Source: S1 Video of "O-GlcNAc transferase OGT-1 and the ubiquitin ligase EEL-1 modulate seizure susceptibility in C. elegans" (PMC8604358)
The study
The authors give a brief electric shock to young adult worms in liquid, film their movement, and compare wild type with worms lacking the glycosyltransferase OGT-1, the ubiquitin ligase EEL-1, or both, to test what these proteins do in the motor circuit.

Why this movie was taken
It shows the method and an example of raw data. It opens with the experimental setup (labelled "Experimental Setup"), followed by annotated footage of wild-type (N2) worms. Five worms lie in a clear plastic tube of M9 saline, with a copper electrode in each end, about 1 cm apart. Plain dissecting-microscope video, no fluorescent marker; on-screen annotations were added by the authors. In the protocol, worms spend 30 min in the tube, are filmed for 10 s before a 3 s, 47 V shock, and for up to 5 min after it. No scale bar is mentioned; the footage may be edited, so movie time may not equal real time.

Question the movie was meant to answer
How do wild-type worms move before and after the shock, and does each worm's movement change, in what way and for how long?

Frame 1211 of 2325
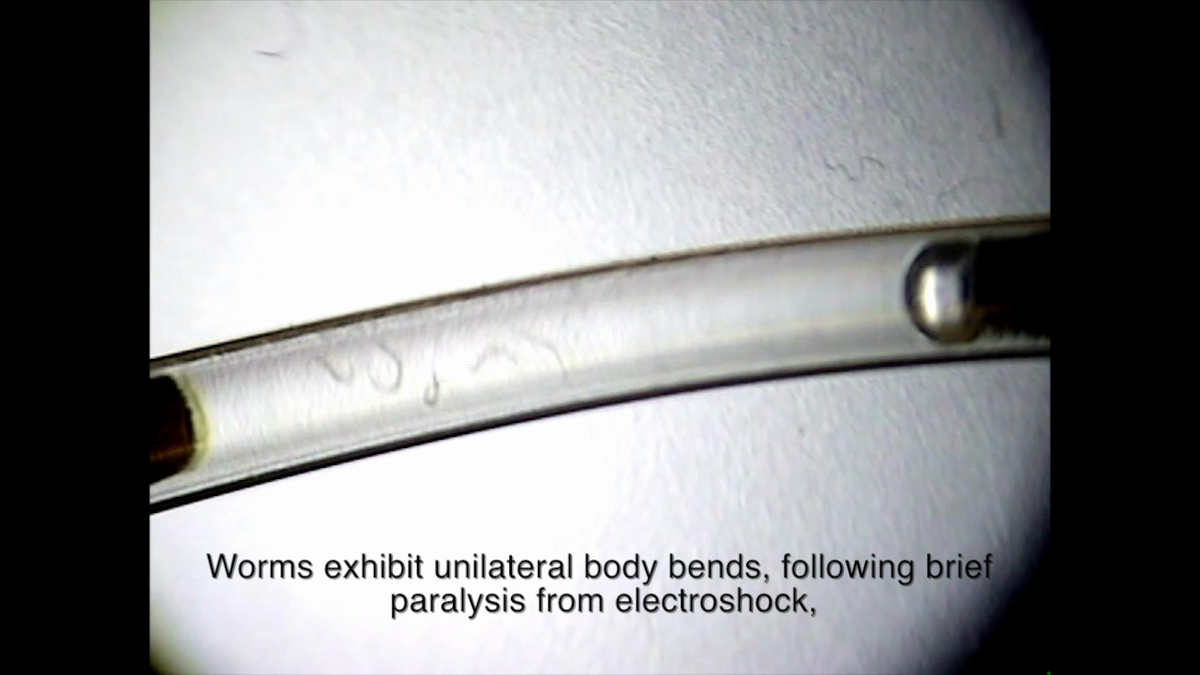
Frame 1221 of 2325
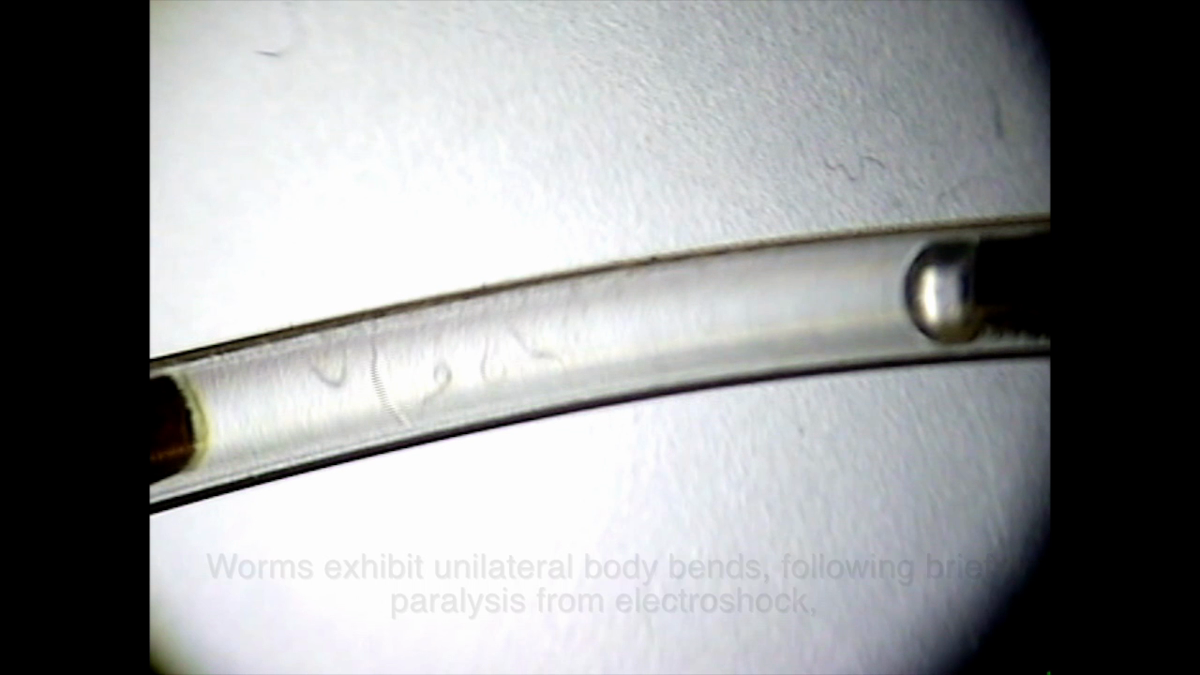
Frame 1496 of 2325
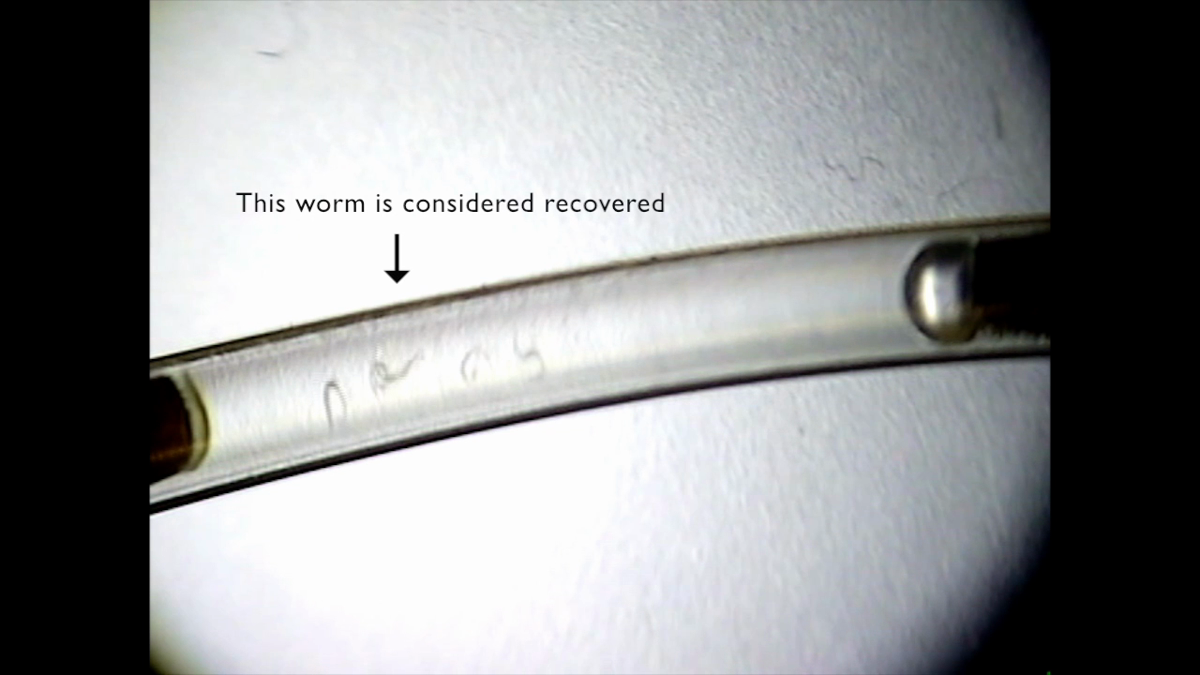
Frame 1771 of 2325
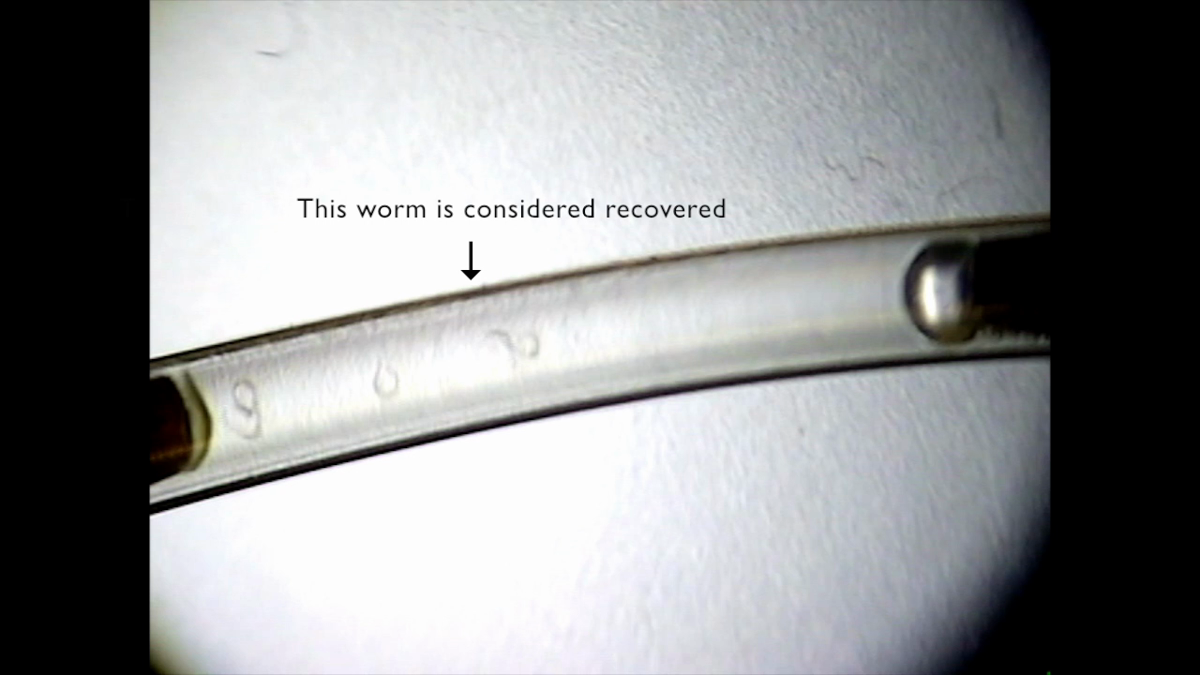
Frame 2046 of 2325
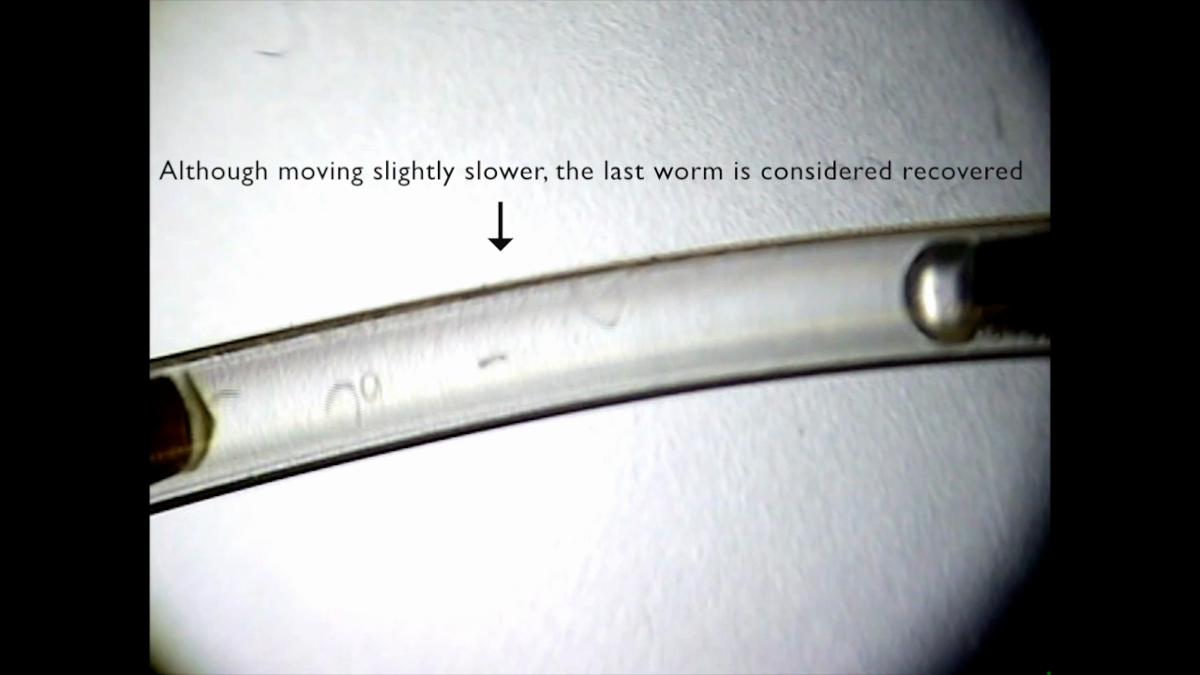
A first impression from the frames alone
Alternation returns before normal frequency, so scored recovery hides a slower phase. Seen in the earlier tracking: baseline cycles last about 16 frames. The nearest worm is still near 25 frames per cycle by about 1496, well after its mark. The third worm alternates from about 1405, some 80 frames before its mark, at 20–24 frames per cycle. The last worm runs at 25–35, and still near 24 at about 2125–2149. One later worm near the clean electrode does beat at about 16. Inference: recovery may have at least two stages, with reciprocal dorsal–ventral switching first and cycle speed later. These could depend on different processes, such as GABAergic relaxation versus excitatory drive or muscle fatigue. A single recovery time would merge them, and mutants could differ in only one.

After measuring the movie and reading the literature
Recovered worms can still swim slowly
After an electric shock, two of five worms scored as recovered still beat at about half to two thirds of the usual rate, but an unshocked worm in the same tube swam as slowly, and the assay's inventors already state that speed is ignored when recovery is scored.

What is missing comes first. The claim needs one worm's rate before the shock, at scoring and later, plus unshocked worms filmed as long. Neither can be had here: worms tangle and lose identity, and there is no sham or mutant film. A rise in rate after scoring was followed in none of the five worms.

A worm swimming in liquid flips its body from side to side about twice a second. After a strong shock it stiffens, bends slowly to one side, then swims. The first reader proposed that flipping returns first and speed later, so that a single recovery time hides a slow phase.

Part of the observation is real. I measured how long worms took to return to the same posture. Two of five swam slowly after being marked recovered at frame 1293. The nearest took 26 frames per cycle from 1417 to 1640. Its neighbour took about 33, over only 12 samples. Other worms later held 16, so the recording itself is not slow.

Much went the other way. Before the shock, the right-hand worm swam about as slowly for 100 frames, then paused and sped up; a direct slow-versus-fast comparison gives it nearly the same score as the nearest shocked worm (0.17 and 0.19), although its rhythm only equals the shuffle limit. That is one of four pre-shock tracks. The third worm's slow cycle is no better than shuffled frames. The last-scored worm has no steady rhythm. The fourth seems to go straight from slow one-sided bends to fast swimming, by eye. In the left pair one worm ends fast, but for the other my two methods disagree, so it may have stayed slow. One worm already marked recovered keeps coiling to the end.

The simplest account is that worms switch among fast swimming, slow swimming and holding, shocked or not, and that the score ignores rate. The founding paper of this assay says so: speed was not considered, only the wave. The movie's caption concedes that the last worm is slightly slower. The source paper's three figures plot rate only before the shock. What is left as new is two cycle lengths from one tube.

The mechanism is untested. The literature suggests the reverse of the first reader's guess: worms lacking GABA signalling still alternate slowly but cannot undulate fast.

An ordered second stage remains possible, at about one in seven. It needs isolated worms filmed before and after shock, beside sham-shocked ones.

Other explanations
(a) Ordered two-stage recovery, alternation first and rate later. Tests needed: rate of one worm before shock, at scoring and later (cannot be run: identities lost at 1285-1393, 1477-1577 and in the left cluster); sham-shocked worms (none); mutants (none). Shown in 0 of 5 worms. For: long slow bout of one worm; third worm 22.9 to 17.6, not significant. Against: equally slow pre-shock bout; fourth worm to about 16 directly (by eye). 15%.
(b) Residual GABA deficit limits rate: untested here. PMC7986531 shows that GABA loss lowers undulation frequency while slow alternation survives, the reverse of the first reader's assignment. Inside (a).
(c) Muscle fatigue or electrolysis products: untested; fast worms in the same fluid argue against a general effect. 10%.
(d) Oblique view, wall or overlap distorting the cycle: nearest worm is edge-on at 1577-1640 (half-period lag 12.5), but its 1481-1600 stretch gives 26.2 (r 0.70 vs 0.55). 5% as main cause.
(e) Playback or sampling artefact: fast and slow worms at different times in one recording, and the pre-shock slow and fast bouts, give no sign; aliasing would need a ~4.7-frame cycle. <3%.

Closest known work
Nearest: PMC5036823 (opened), the founding electroshock assay from the same lab. Same: states that wave speed was ignored when scoring recovery; extremely slow unilateral bends after shock. Left as new: only the cycle lengths of two worms in one tube.
PMC7986531 (opened): GABA transmission needed for fast undulation, not for slow alternation. Same: rate and alternation separable. Differs: mutants, optogenetics and touch, no electroshock.
PMC2834598 (opened): wild type alternates swimming and quiescence in liquid. Differs: bouts of minutes, no shock.
PMC13347130 (opened): brief AC stimulus on agar gives a prolonged rise in speed. Differs: crawling, milder stimulus, centroid speed.
PMC11296113 (opened): unc-49 mutants thrash less; no electroshock data in the passages read.
Not opened (openings only): PMC4319468, reduced speed after shock waves; PMC9396355, PMC12880658, same assay, recovery times.

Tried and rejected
Checks failed or returned nothing and were not used. My first version said that one of the left pair sped up whichever is which, and that the second worm slowed after a near-normal start; a check does not support either firmly, so both are withdrawn to 'by eye' or 'unclear'. Whole-track recurrence of worms 4 and 5 and the slow middle worm gives no reliable rate because they hold coils. The signed bend fails on rings and end-on worms: it misses beats even in the regular outer worm (median 16, mean 29), so its means overstate cycle length. Frame bootstrap ignores autocorrelation, so the intervals are too narrow. Dorsal and ventral sides could not be told apart.

